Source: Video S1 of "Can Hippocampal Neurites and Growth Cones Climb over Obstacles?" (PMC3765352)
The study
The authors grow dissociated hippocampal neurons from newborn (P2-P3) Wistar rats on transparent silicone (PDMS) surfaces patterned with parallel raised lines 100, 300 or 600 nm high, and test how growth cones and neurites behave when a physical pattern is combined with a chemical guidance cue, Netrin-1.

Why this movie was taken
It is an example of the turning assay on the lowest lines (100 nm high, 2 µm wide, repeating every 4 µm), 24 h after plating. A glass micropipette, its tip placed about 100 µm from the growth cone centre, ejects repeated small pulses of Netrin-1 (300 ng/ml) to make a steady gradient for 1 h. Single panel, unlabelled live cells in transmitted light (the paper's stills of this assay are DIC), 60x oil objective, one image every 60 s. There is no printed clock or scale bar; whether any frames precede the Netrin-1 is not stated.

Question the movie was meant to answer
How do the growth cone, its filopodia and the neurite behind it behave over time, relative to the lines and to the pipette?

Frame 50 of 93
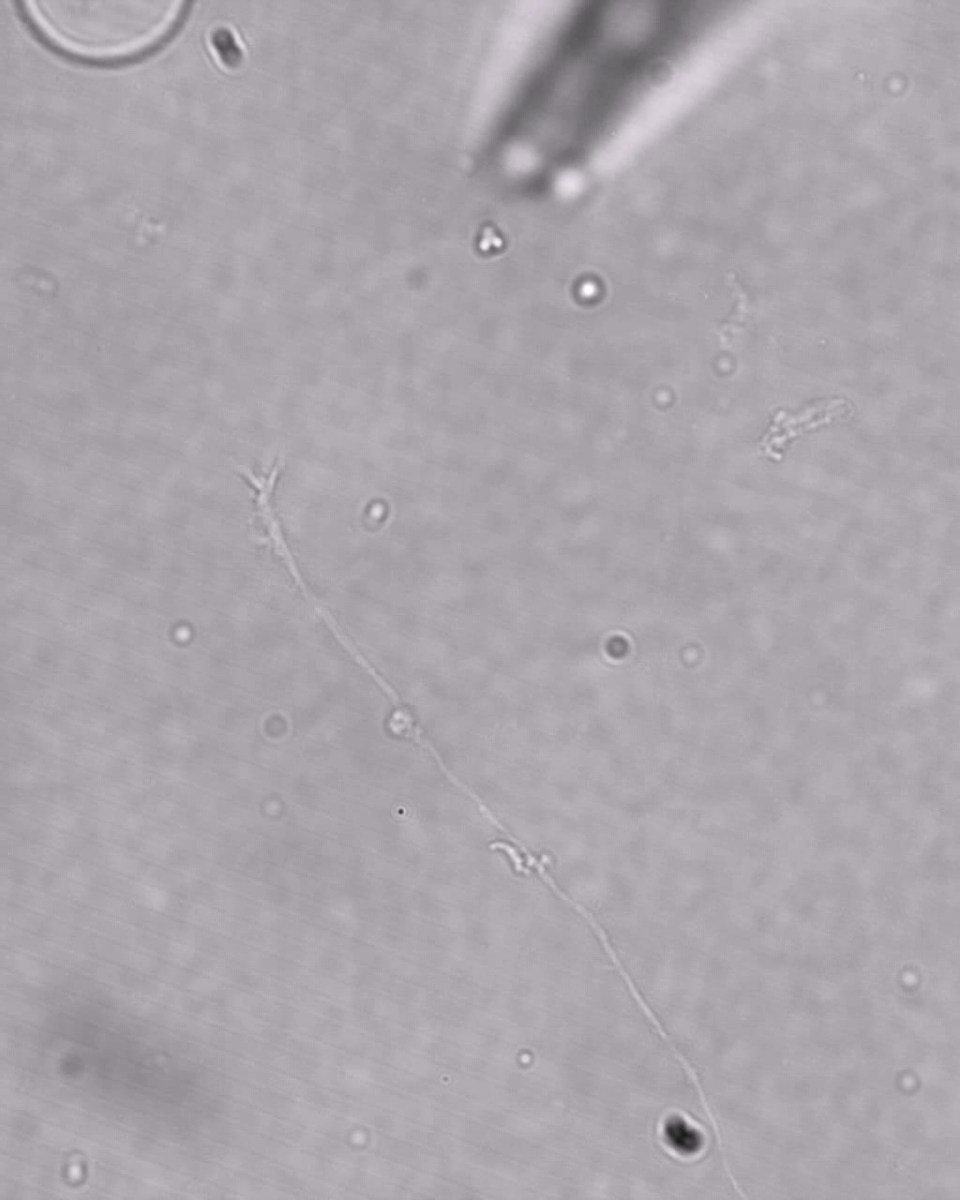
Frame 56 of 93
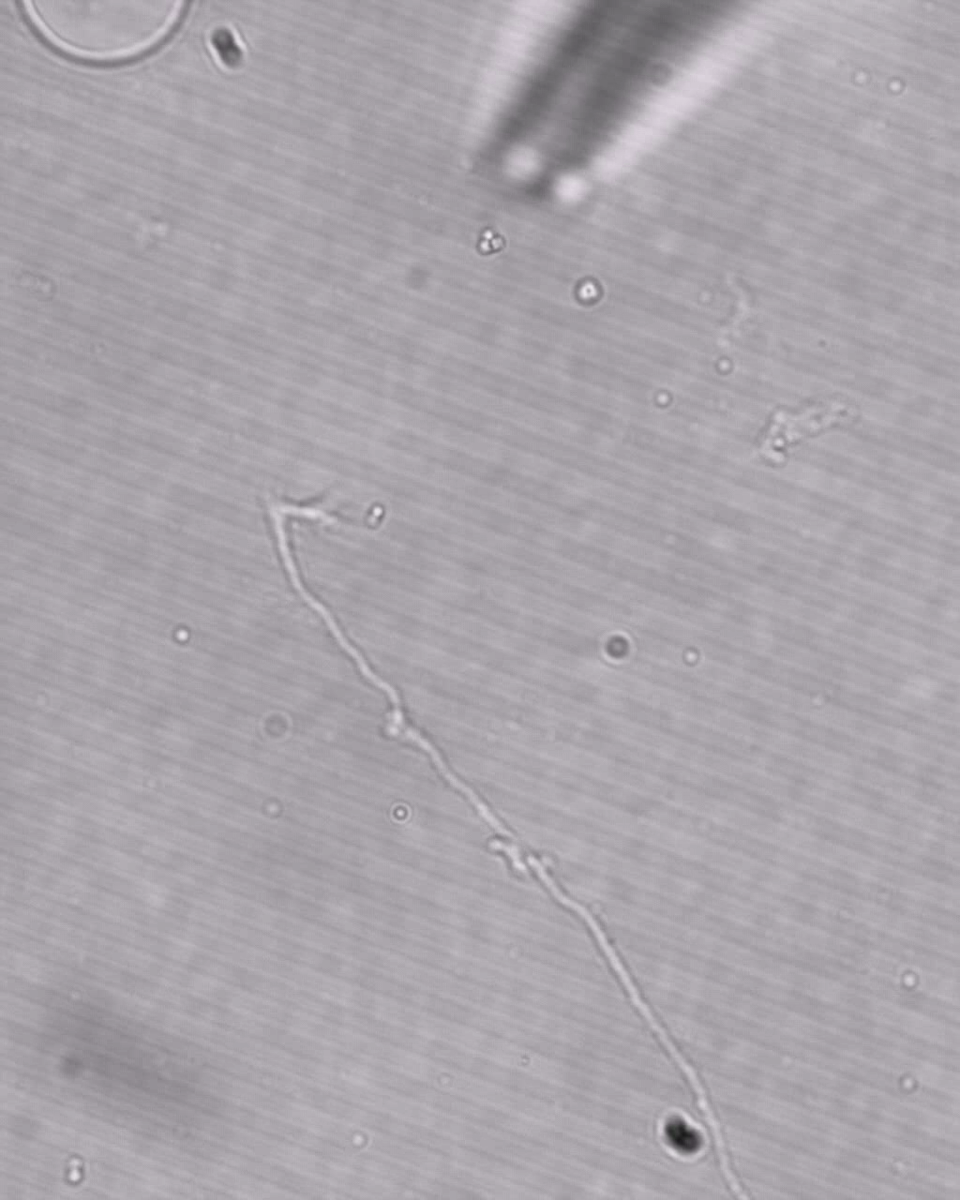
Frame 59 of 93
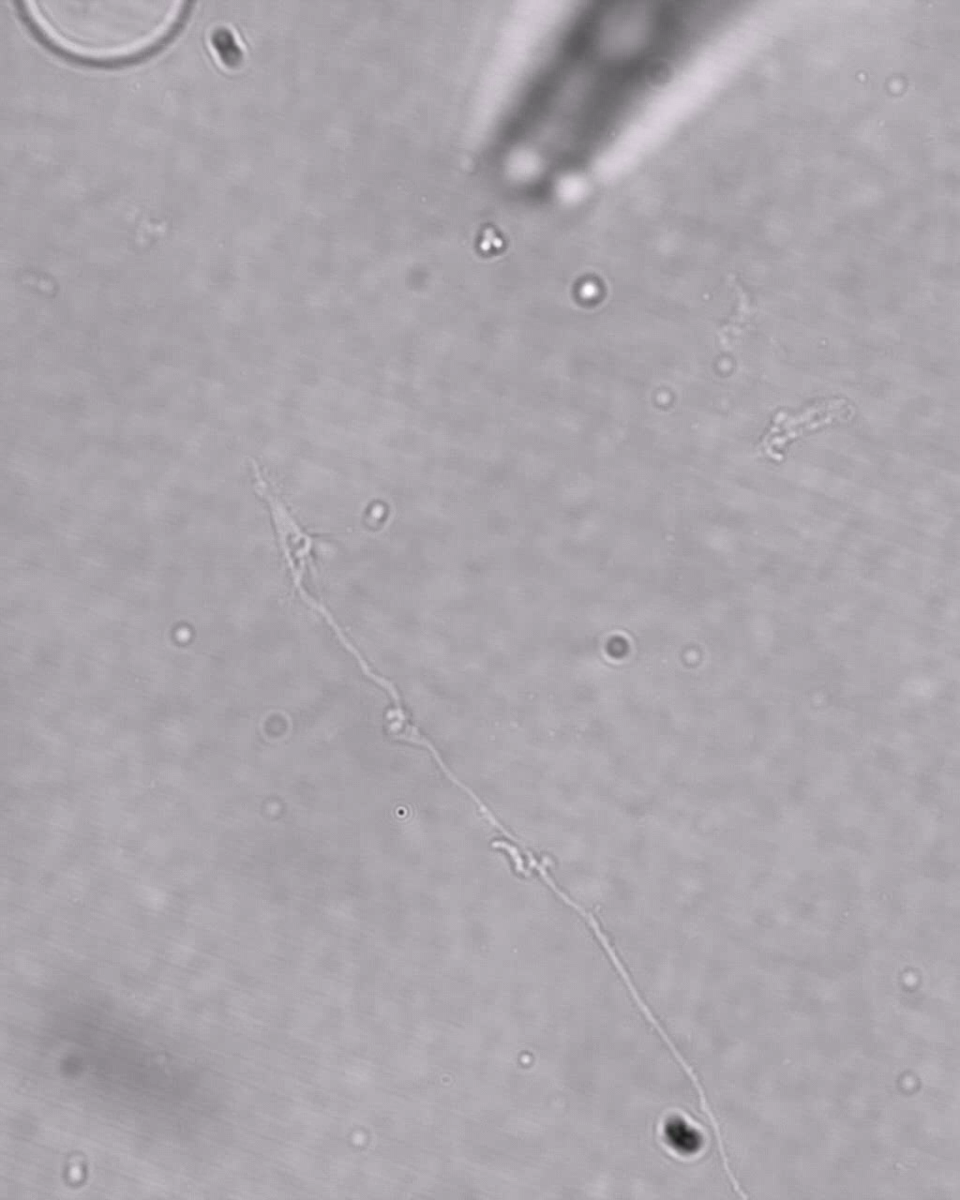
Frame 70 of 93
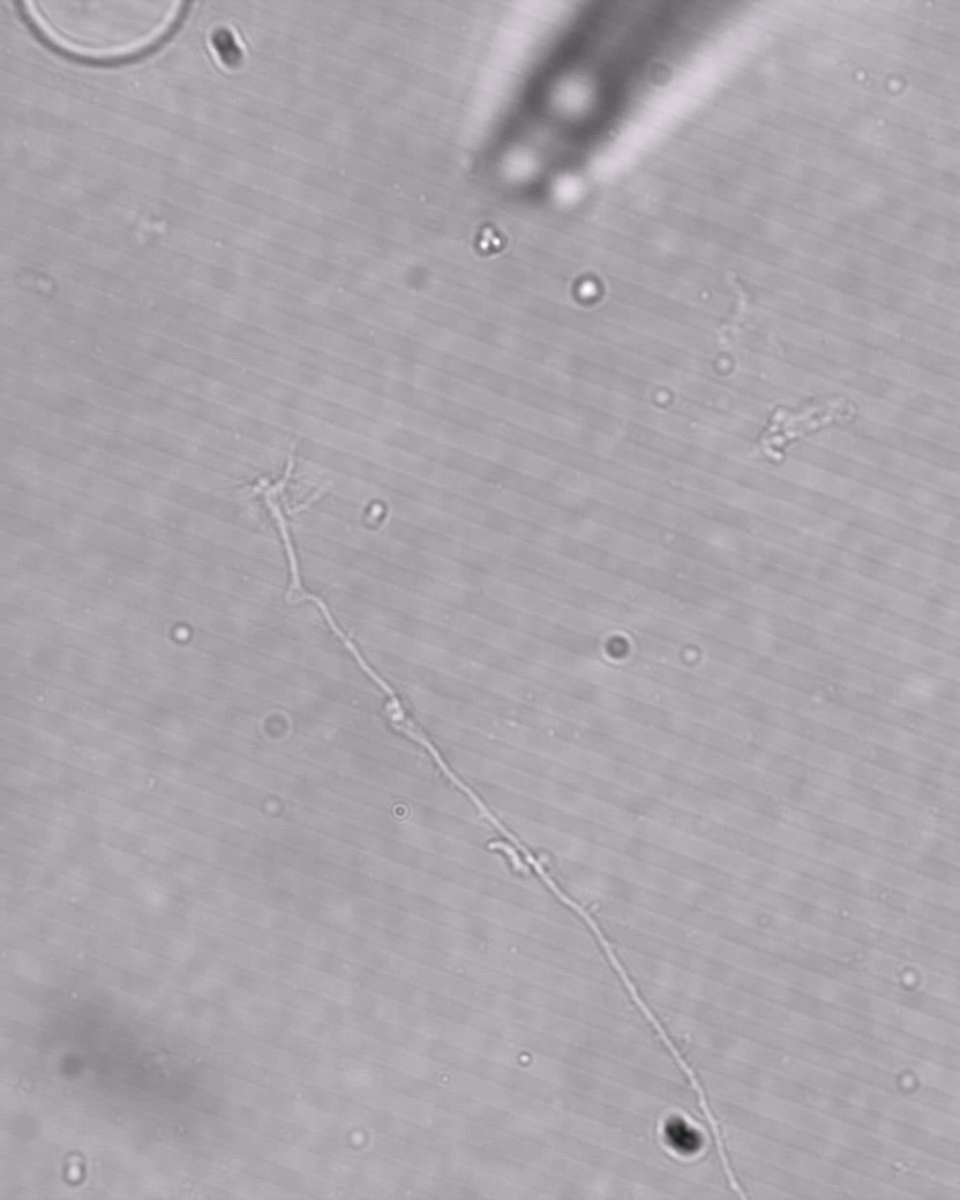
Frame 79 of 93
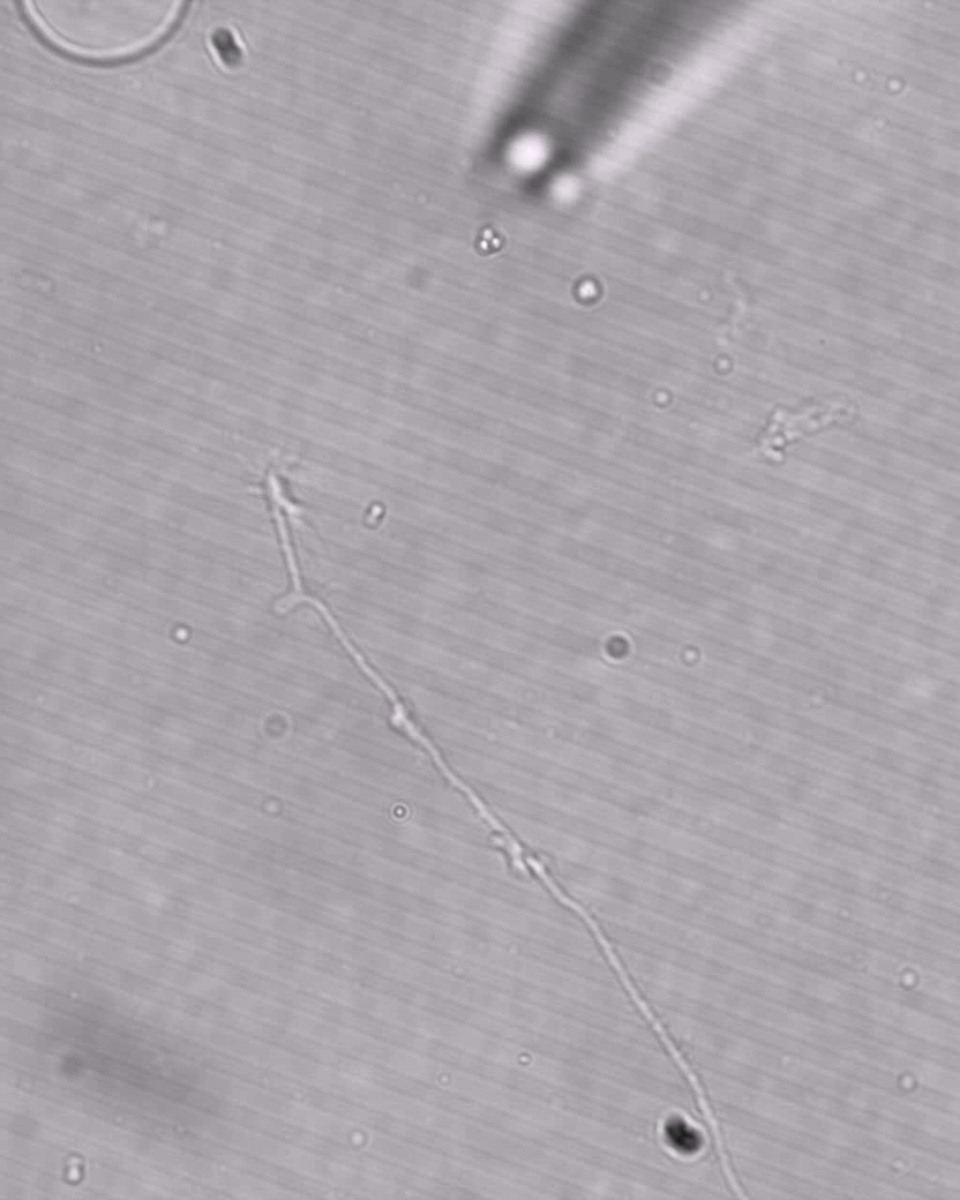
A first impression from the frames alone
The only lasting turn moves the neurite toward the perpendicular of the ridges, a direction lying close to the pipette direction. Seen: the bend raises the crossing angle from about 30-35° to about 55°, and the new segment still points about 45° short of the pipette. By eye, the direction perpendicular to the ridges lies only about 20° from the line to the pipette, so turning toward one also turns toward the other, and the new heading is nearer the perpendicular. Established knowledge, from memory and not checked here: rat hippocampal neurites on some shallow, narrow grooves have been reported to grow perpendicular to them. Inference: the bend could be perpendicular contact guidance, Netrin-1 attraction, both or chance. The usual contrast of 'along the ridges versus toward Netrin-1' misses this possibility.

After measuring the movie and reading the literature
One neurite bend cannot separate ridges from Netrin-1
In one filmed cell a nerve process bends by about 22 degrees to cross shallow ridges more steeply, but the Netrin-1 pipette lies in almost the same direction as straight across the ridges, and the same process already carried a bend of similar size the other way, so this one bend cannot show which cue, if either, steered it.

The tests that could assign a cause are missing: no opposed pipette position, no vehicle movie on 100 nm lines, no set of headings on flat PDMS, and the Fig. S2 image could not be opened. What follows is 1 bend in 1 neurite in 1 movie.

The geometry described by the first reader is largely right. The ridges run 20.5° down to the right with a 43.1 px repeat. Over frames 64-93 the shaft behind the bend crosses the ridges at about 30° and the segment beyond it at about 52°, a turn of about 22°. The pipette bearing is about 61° from the bend and 48° from the growth cone; the perpendicular is 69.5°. The two directions nearly coincide. The new segment is about 37° from the perpendicular and 46° from the pipette: nearer the perpendicular by a small margin, and short of both.

Several measurements go against reading this as perpendicular steering. From the first frame the older shaft goes from about 48° to 27° relative to the ridges, a bend of similar size towards them, though how it formed was not filmed. The new bend was not continuous from frame 41: the neurite was nearly straight at frames 50-52 and bent again from 56-64, near a point where a side stub later grew. Tension and local attachment may shape the kink (inference; adhesion was not imaged). Many frames between 17 and 62 are copies, leaving about 65 distinct, and most of the advance was over by about frame 66. In its favour, the bend then persisted at 47-59° in all but one distinct frame.

Because the perpendicular and the pipette lie on the same side of the old heading, any moderate clockwise turn approaches both; chance would give this sign about half the time (inference). The movie cannot apportion cause. My leading reading is ordinary meandering with or without weak Netrin-1 bias.

The paper states that neurites on 100 nm lines grew randomly in all directions, with 12 of 28 cones attracted and 13 repelled. That weakens perpendicular guidance without testing it, since none of Figs 1-6 plots headings against the ridges. Its attraction example has the same alignment of cues (by eye). Perpendicular growth of hippocampal neurites on shallow grooves is already in print, as cited in PMC3520951, and is mentioned in passing by the source.

What remains is a caution about this movie's geometry: pipette position relative to the ridges should be varied and turns plotted against both axes with a vehicle control. No new behaviour is shown.

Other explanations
1. Netrin-1 attraction (about 25%). For: the turn is towards the pipette; attraction reported in 12/28. Against: the segment stops about 46° short of the pipette; little advance after about frame 66; 13/28 cones turned away. Untested here: no vehicle movie.
2. Perpendicular contact guidance (about 10%). For: the new heading is about 9° nearer the perpendicular than the pipette; perpendicular growth of embryonic rat hippocampal neurites on shallow, narrow grooves is reported, as cited in PMC3520951. Against: stops 37° short of perpendicular; the same shaft bends equally far the other way on the same ridges; authors state random growth on 100 nm lines.
3. Mechanical pinning at an adhesion or at the side stub beside the bend (about 5% as sole cause; may contribute to the sharp shape). For: the neurite straightened at frames 50-52 and re-bent at about the same place, where a stub grew from about frame 64. Fig. 6 shows paxillin along neurites but not in filopodia, which is compatible with but no test of this. Against: does not explain the cone's direction; adhesion was not imaged in this cell.
4. Artefact: rejected. The angle is stable across focus changes and drift is small.

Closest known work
Nearest opened: PMC3765352 (source, opened): same cells, lines and Netrin-1; reports turning and crossing, but no ridge-angle distribution and no discussion of the overlap of cues.
PMC3520951 (opened, passages): states that Rajnicek et al. 1997 found embryonic rat hippocampal neurites changing from perpendicular to parallel with increasing groove depth (up to 1.1 µm) and width (up to 4 µm), and lists Nagata 1993 on perpendicular contact guidance. Same: hippocampal neurites on grooves. Differs: quartz, embryonic, no Netrin-1. The 1997 paper itself was not opened.
PMC9417336 (opened, passages): mouse cerebellar neurites on micrometre-high steps; discusses perpendicular contact guidance, citing earlier work.
PMC12457675 (opened, passages): growth cones on nanoridges favour near-parallel or near-perpendicular and rarely about 45°; a heading of about 52° fits neither peak.
PMC3012734 (opened, no passage matching 'perpendicular').
Left as new: only the measured geometry of this one movie, i.e. that its pipette and the ridge perpendicular nearly coincide. No new behaviour.

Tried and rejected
Ridge pattern as camera or codec artefact: rejected, a focus-dependent harmonic series. Stage drift or unequal pixel scaling: rejected. Frame number as minutes: rejected because of copied frames. Fig. 1E-G as a clean separation of perpendicular from pipette: rejected, the neurite first bends towards the lines and only the tip then points down. Video S2 as a control: rejected, different height and drug. Headings at frames 35-41, 59 and 81 as neurite angles: set aside, the trace may run through the growth cone. Fig. S2 image as vehicle control: could not be opened.

